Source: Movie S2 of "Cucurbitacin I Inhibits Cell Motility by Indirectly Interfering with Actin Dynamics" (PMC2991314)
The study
The authors test how cucurbitacin I, a plant triterpenoid, acts on cell migration and the actin cytoskeleton, using cultured mammalian cells, Dictyostelium amoebae and purified actin.

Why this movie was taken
It follows the random motility of B16-F1 mouse melanoma cells, plated on laminin-coated dishes overnight, through a period without compound, a period with cucurbitacin I, and a period after the compound was washed out. Single-panel phase-contrast imaging at 37°C; no fluorescent marker, so grey levels do not report any particular molecule. A clock and a treatment label are printed at the bottom (first frame 00:00, "No compound"; last frame 11:45, "Compound removed"). Frames are 3 min apart, and 236 frames fit the clock read as hours:minutes. The caption gives 45 min without compound, 45 min with it, then 5 h after washout, which is shorter than the printed clock; rely on the printed labels. The dose is 100 nM in the caption but 200 nM in the main text. No scale is given.

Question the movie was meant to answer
Do the movement and shape of B16-F1 cells differ between the periods without compound, with compound and after washout, and if so, when?

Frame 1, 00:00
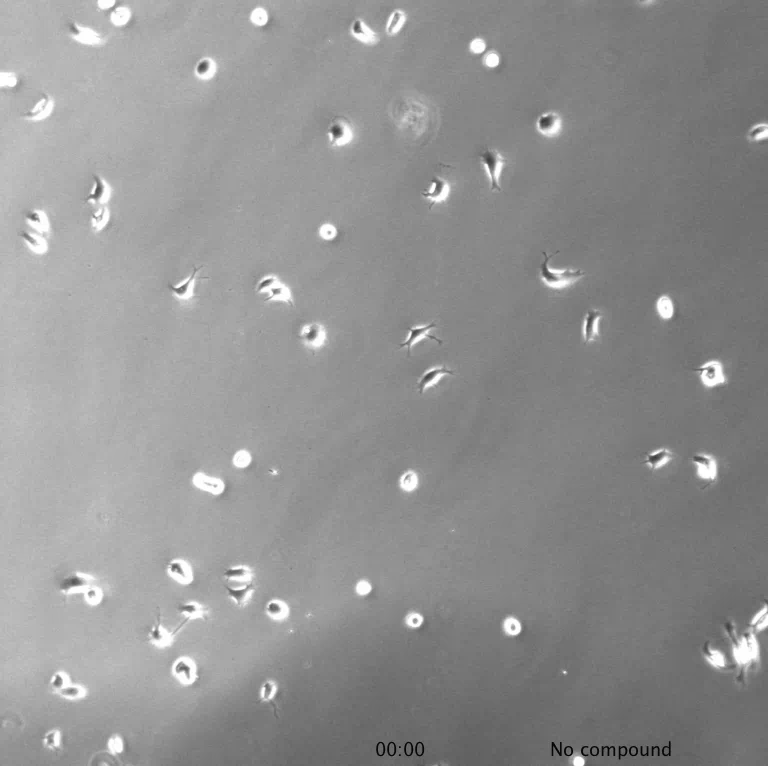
B16-F1 melanoma cells crawl by turning actin over. In work on these cells, Arp2/3-branched filaments assemble at the front and push out a broad, thin lamellipodium, integrins grip the laminin beneath it, myosin II helps pull the rear forward, and filaments are dismantled behind the front to resupply monomer. Migration needs both assembly and disassembly, so a compound that upsets either should change cell shape and speed together. Adding cucurbitacin I and then washing it out tests whether it does this, how fast, and whether the cells recover.

Before any compound, this sparse population is already mixed. Many cells have attached and polarised: some are crescents, with a curved body that would suit a broad leading edge, while others are spindle-shaped or angular, with thin processes that are probably retraction fibres or tails still stuck to laminin. One such strand links two neighbouring cells in the close-up. Other cells are compact and ringed by a bright phase halo, so they are thick and poorly spread; they could be weakly attached, dividing or dying. Several close pairs may be recent daughters. Rounding therefore exists without drug and cannot by itself indicate its action. Motility cannot be judged from one frame, and lamellipodia may be too thin to resolve here.

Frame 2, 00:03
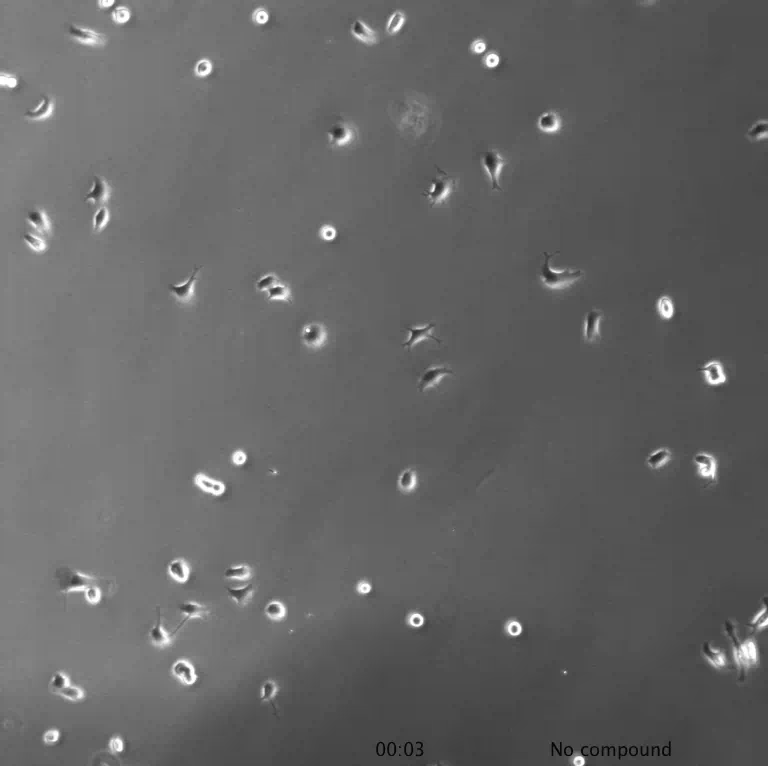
Over these three minutes, the untreated melanoma cells hold their positions and overall polarity while a few reshape locally. Almost every crescent, spindle and round cell sits where it was. B16-F1 cells on laminin have been reported to move at about 1.5 µm per minute with lamellipodia and about 0.4 µm per minute without [PMC9511706], so a cell would cover only a small part of its own length, and this does not mean the cells are immotile.

The strand joining the two neighbours persists, so that attachment outlasts the interval. The broad cell beside a rounded one now shows a flat, thin sheet at its outer end, possibly a lamellipodium advancing. On the opposite side of the field, a small spiky cell has become a smoother oval, probably by withdrawing its processes. The field darkened and halos shrank in all cells at once, so a clearer sheet or weaker halo alone is not evidence of spreading.

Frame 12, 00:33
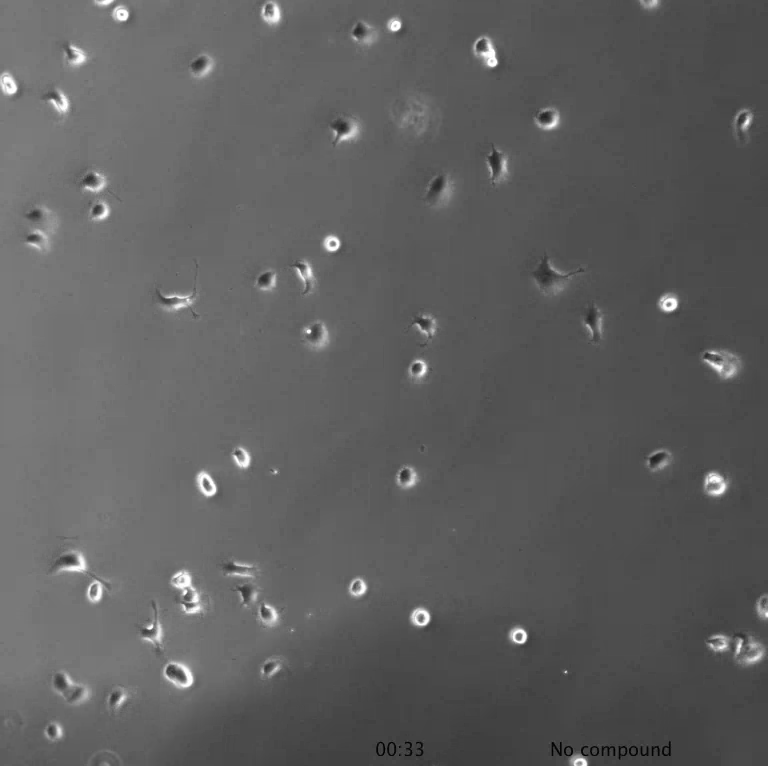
Before any drug, the melanoma cells move and remodel in both directions: some spread, others round up or pull in their tails. A compact, bright-haloed cell flattens into a broad sheet, the large crescent widens, and a spiky cell loses both its spikes and its halo as it flattens into a broad oval, probably through actin-driven protrusion. Meanwhile an angular cell rounds up and several tails shorten into their cell bodies, which would fit actomyosin contraction and loss of adhesion. The strand joining two neighbours is gone by about 00:18. Next to the upper of these two, a large oval body resolves into two cells between 00:24 and 00:30, and the lower one comes to touch it; this could be a division or two overlapping cells parting. A touching pair elsewhere also separates.

Speeds differ widely. One cell near the lower edge waits, then travels roughly two body lengths, mostly after 00:18, while several small round cells merely shift slightly and do not spread; passive drift could explain that. This half hour sets the baseline: untreated cells cycle between spread and compact shapes, so a drug effect should appear as many cells losing that cycling together.

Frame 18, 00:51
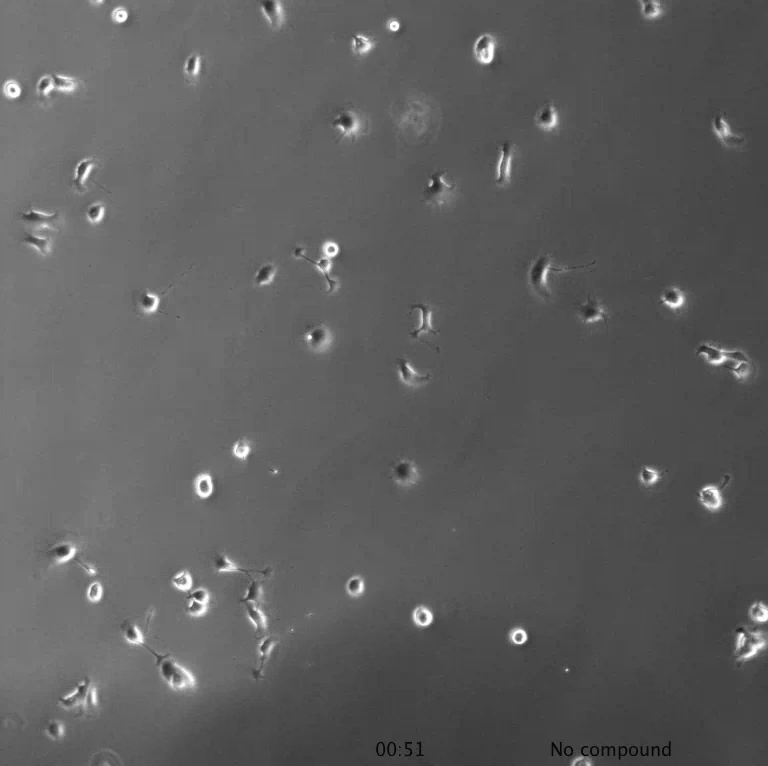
Still without compound, the melanoma cells keep protruding and contracting independently. A round cell near the centre of the population flattens into a crescent by about 00:42, and its neighbour widens into a two-ended shape with a concave back, probably as actin pushes a broad front outward. Another rounded cell puts out small spikes by 00:51, so some compact cells are viable and can re-spread.

Others withdraw. The branched cell collapses to a compact body by 00:45, leaving thin strands that are probably retraction fibres still held on laminin. A spindle shortens similarly, and a flat oval cell contracts between 00:42 and 00:51. Myosin II pulling against failing adhesions would explain this.

Cells also meet: two near the edge come together, and a process joins a small cell to a large oval one. Several bright round cells never spread. Because the label still reads no compound, retraction with trailing fibres belongs to the baseline.

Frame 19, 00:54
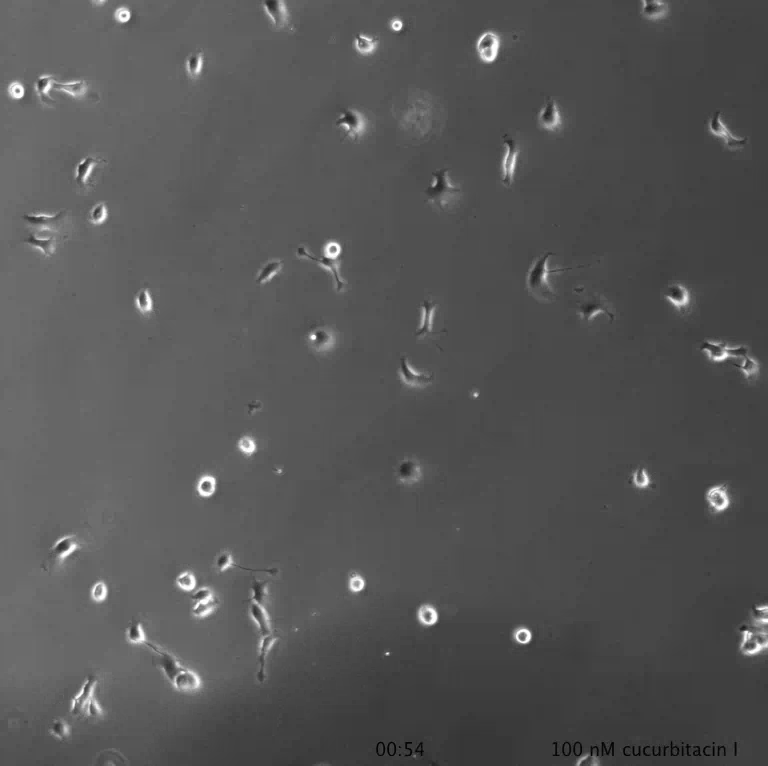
Cucurbitacin I is now on the melanoma cells, labelled 100 nM, but they do not respond as one population. The large crescent, the spindles, the branched cell and most bright round cells keep their general forms, so there is no widespread collapse or rounding at this first treated frame.

Several cells do lose thin attachments. The compact cell with two long fibres becomes a short, smooth spindle, a polarised cell near the lower edge loses its tail, and a rounded cell in the close-up withdraws its stubby process. Others still change in the opposite direction: a spindle lengthens, and a compact spiky cell flattens into an arch.

This mixture of losses and gains is what the untreated cells were doing, so ordinary cycling with myosin-driven retraction is the simplest reading. Shapes differ more across this step than across the earlier three-minute steps, so more time may have passed than the clock shows. The cells also shift slightly together and new debris appears, which suggests the dish was disturbed, and fluid shear could have broken weak fibres. An early drug effect on actin remains possible, but one frame cannot show whether cycling has stopped.

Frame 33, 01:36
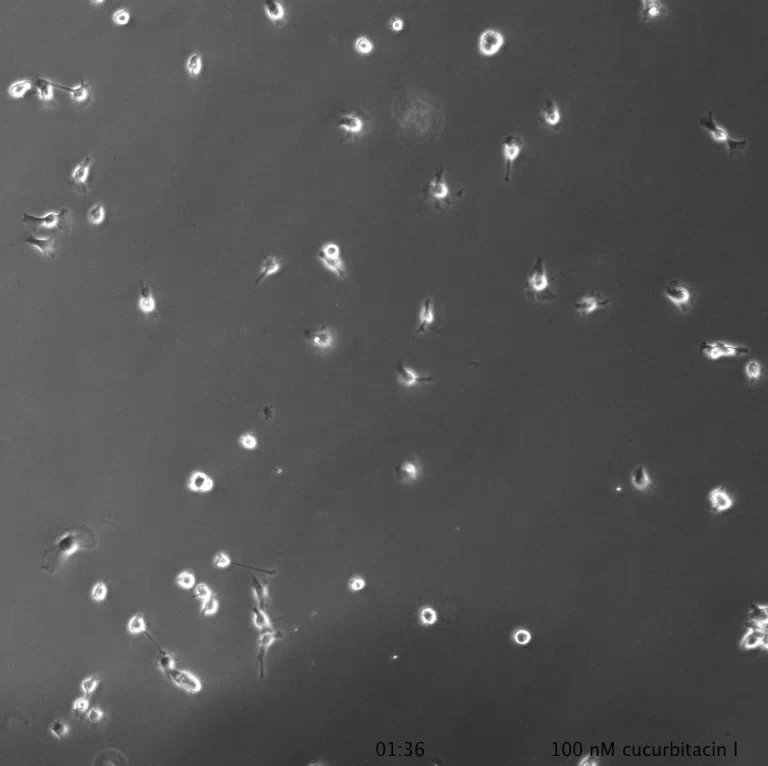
With cucurbitacin I present, the melanoma cells stop travelling almost at once and then draw into their centres slowly, so arrest comes well before contraction is complete. Before treatment, about a fifth of the cells shifted by more than roughly 8% of a round cell's width in any three minutes; about one in twenty do so by 00:57 and almost none by 01:09. The large crescent contracts into a bright, thick body with short dark arms, although its long fibre stays attached until about 01:24. The branched cell pulls in its long arm by about 01:15, a flat cell gains a raised centre between 01:21 and 01:30, and a clustered trio becomes three compact bodies. Focus drift could brighten centres but not shorten arms.

Many processes stay put as the bodies round, so adhesion probably outlasts protrusion. Actin turnover may be failing at the front while myosin II still contracts; stronger contraction is an alternative that these images cannot exclude. The gradual course over tens of minutes makes fluid shear an unlikely cause of the contraction.

The response is incomplete: one cell near the edge keeps a broad, thin sheet that becomes clearer and somewhat wider from about 01:12, so limited protrusion may remain possible. Already round cells reveal little.

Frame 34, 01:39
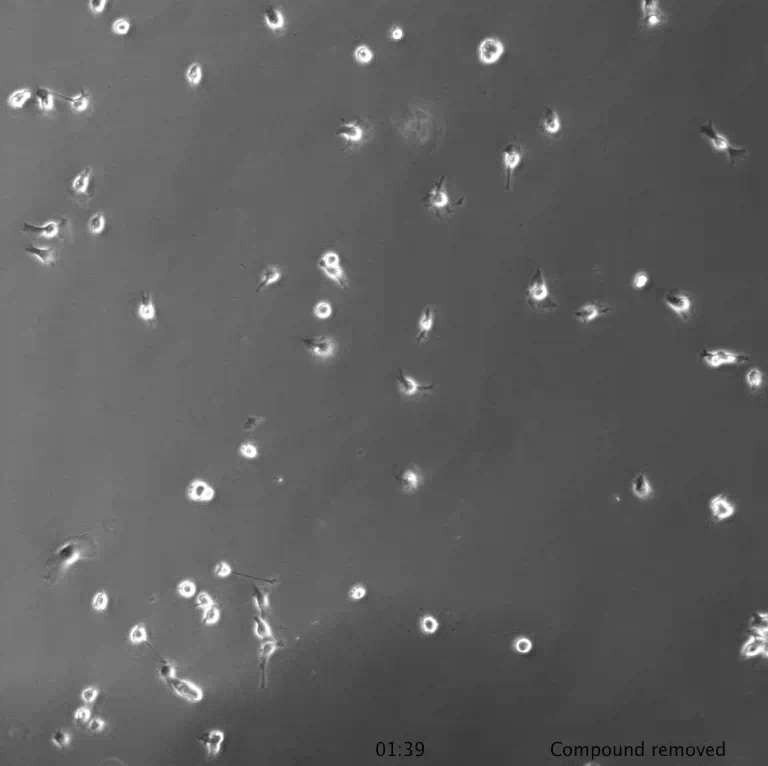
The melanoma cells remain in their contracted state just after cucurbitacin I is washed out, with no population-wide re-spreading in this first frame. The star-shaped and two-armed cells keep thick, bright centres and short dark processes. The one broad cell still has its flattened shape, though its thin margin is harder to see, perhaps partly from a focus change.

The attachments survive the medium exchange: the contracted cells keep their places relative to one another, and even the long, thin fibre from one rounded cell persists. This supports the earlier inference that laminin adhesion outlasts protrusion. Two bright round cells and one with short processes appear in previously empty ground, too far to have crawled in three minutes, so they were probably loosened elsewhere and carried in by the wash.

Removing compound from the medium need not clear it from cells. Recovery probably requires drug loss or repair of affected proteins, then rebuilding of dynamic actin; whether that happens remains open.

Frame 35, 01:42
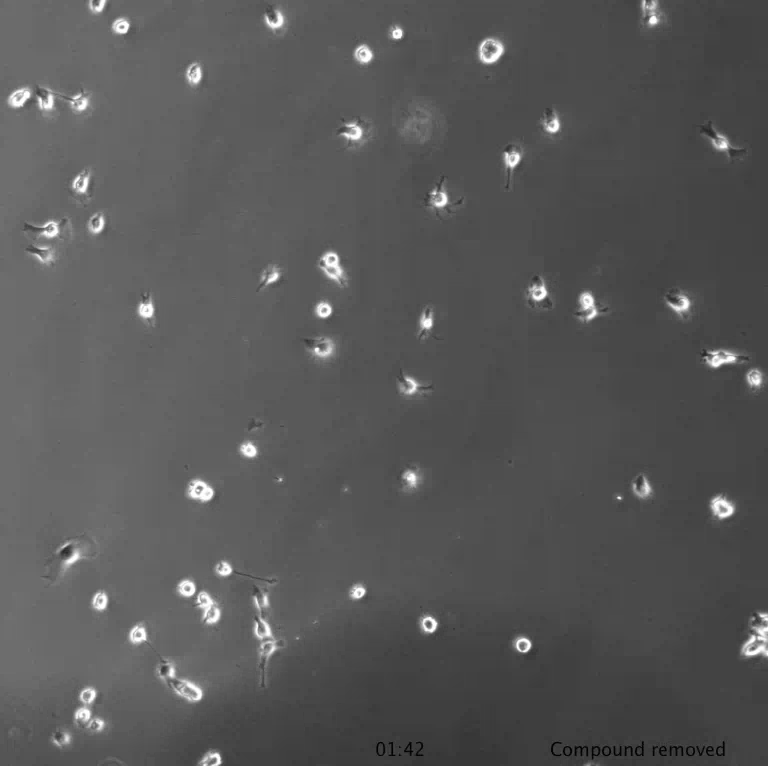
The attached melanoma cells are still contracted soon after washout. Most keep their thick centres, short arms and positions, so actin-driven spreading has not resumed across the population.

There are small local changes. One cell's tall, pointed process becomes a shorter, blunt lobe while the flat skirt at its base stays. This could be early remodelling of the edge or just further retraction. The broad cell's thin margin is clear again, so its dimming in the last frame was probably focus rather than loss of its lamellipodium.

A bright round cell leaves its place, and a similar one now sits against the two-armed cell about two cell widths away. That is too fast for crawling by such a cell. It was probably barely attached and drifted until it lodged there, although one cell floating off and another settling would look the same. Either way, this supports passive transport of loose cells after the wash and should not count as recovered motility.

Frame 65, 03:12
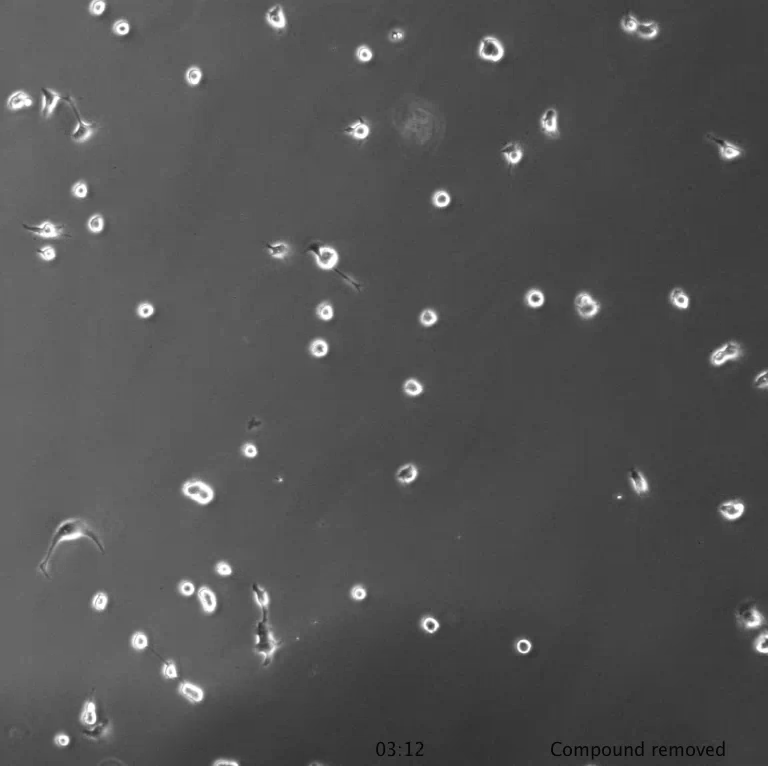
Rounding continues for well over an hour after washout, so the contraction seen at 01:39 was unfinished rather than a settled state, and movement stays almost absent, lowest around 02:15. The star-shaped melanoma cell loses its arms and is a smooth sphere by about 02:27. The two-armed cell, with the loose cell still lodged against it, becomes compact too, and the former large crescent is round by about 02:57, nearly all without leaving their places. Adhesion therefore outlasted protrusion only for a while: the arms are eventually lost, but enough contact remains to hold the bodies. Retained compound or lasting damage to actin turnover, with myosin still pulling, would explain this; general stress cannot be excluded.

A minority regain activity, mainly after 02:30. A small tailed cell turns and shifts, one linked cell crawls away drawing its strand long, and the broad cell becomes a large arch with two trailing ends. In the central pair, one cell extends a long process, apparently beneath or around its rounded partner. These cells probably have working protrusion again. The broad cell had held an almost unchanged outline until 02:27, so it too had paused before reshaping, but population recovery is not yet shown.

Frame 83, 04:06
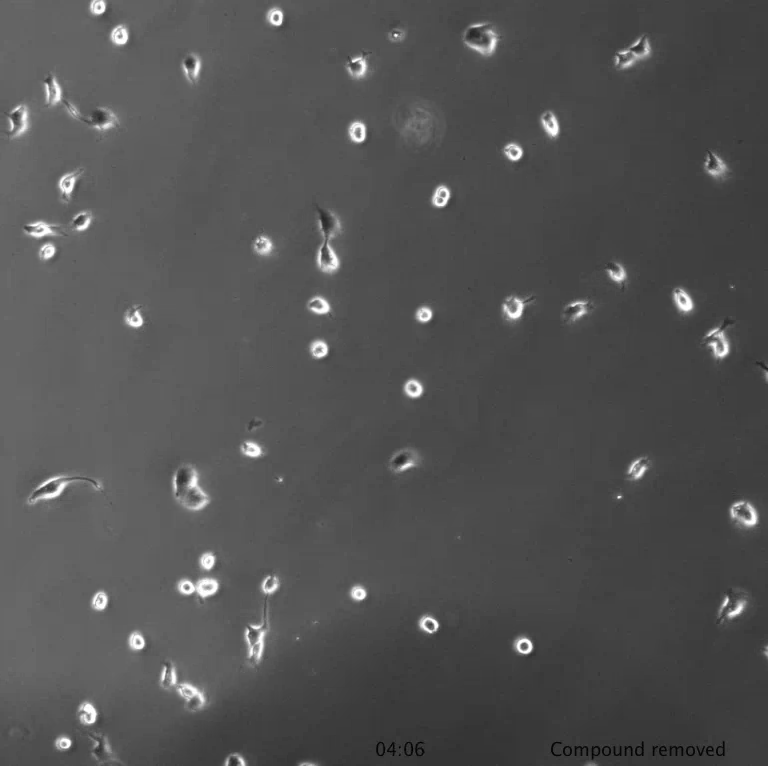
Active shape cycling is returning to much of the population about two and a half hours after washout, so recovery now reaches beyond the earlier minority. Several rounded melanoma cells re-spread, mostly after 03:30: some near the edge become flat or spindle-shaped, others put out short processes, and the former large crescent flattens again from about 03:39. The compact mass formed when a drifting cell lodged against the two-armed cell draws out and parts into two crawling cells by 03:48, so this is two cells separating rather than a division. Actin assembly and disassembly have probably recovered enough to drive protrusion, perhaps as retained compound is lost or damaged actin is replaced.

The broad arched cell advances, then narrows into a spindle with a long tail, so retraction works alongside protrusion. The central pair withdraws its long process and resolves into two bodies joined by a thin neck, which supports the two-cell reading.

Recovery is uneven. Many round cells stay put, and a few spiky ones round up. Two compact cells turn two-lobed: one at 03:42, which is a single oval again by 04:06, and the former star-shaped cell from 03:57. Both could be attempts at cytokinesis, so some rounding may be mitotic; surface blebbing could look similar.

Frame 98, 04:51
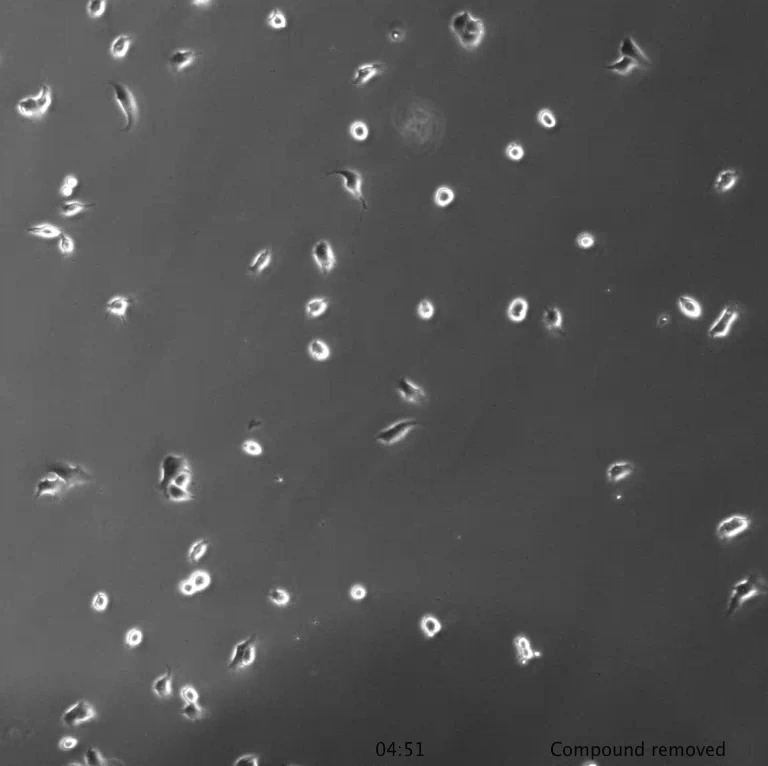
The washed melanoma cells now crawl, detach and re-spread repeatedly, so recovery strengthens between two and a half and just over three hours after washout. The central pair breaks its neck by about 04:30; one cell moves off as a tailed crescent while its partner becomes a compact oval. The strand between two cells lower down also disappears by about 04:21. Two round cells flatten, and a nearby oval one stretches and travels. Protrusion, adhesion release and contraction therefore probably operate together again.

Rounding now looks reversible rather than a one-way collapse. The long-tailed cell contracts into a bright two-lobed body by 04:21, then flattens as two touching cells by about 04:36, consistent with division, though two overlapping cells could look similar.

The two-lobed cell from 03:57 becomes a single ring by about 04:15, so completed cytokinesis there is not supported. The former large crescent rounds again, turns two-lobed between 04:24 and 04:27, then becomes one larger oval; both could be failed cytokinesis or merely surface blebbing. A third cell rounds by 04:18 and holds a dumbbell shape from 04:33. One round cell sprouts small bright blebs from 04:18, possibly dying.

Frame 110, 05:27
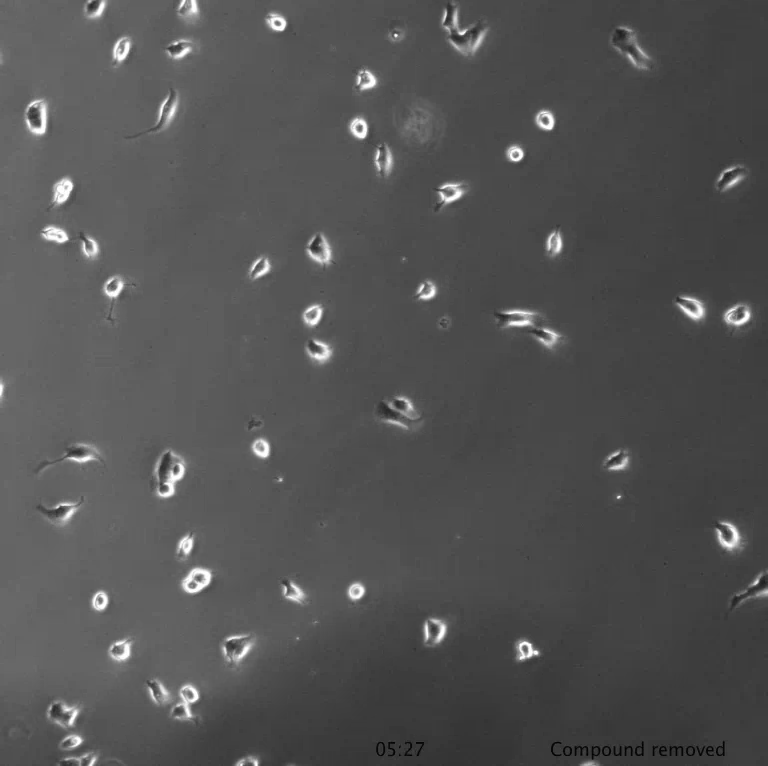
Melanoma cells that were round at the start of this interval keep re-spreading, more than three hours after washout. The former large crescent, which had already spread and rounded once since the wash, flattens from about 05:03 and draws out into a long, thin spindle by 05:21, touching its smaller neighbour. The former star-shaped cell, round or two-lobed since about 02:27, grows angular processes from about 05:09, its first return to spreading. A third, which had crawled before rounding, spreads, contracts by 05:09 and then becomes a spindle. The star-shaped cell's late start suggests that each cell restores enough actin turnover at its own pace, perhaps because retained drug or damage differs; the other two fit ordinary cycling.

Rear release also works. The two-tailed cell withdraws its lower tail by about 05:09, then its other one, ending as a compact spindle; myosin II contraction with adhesion release would explain this. The two cells that came from the long-tailed body part from about 05:09 and stay joined by a thin thread until about 05:21, which strengthens the case for a division. Elsewhere two crawlers meet and partly overlap.

Several cells remain round, and one becomes compact between two long fibres, as happened before treatment. The blebbing cell does not re-spread, so it may be dying.

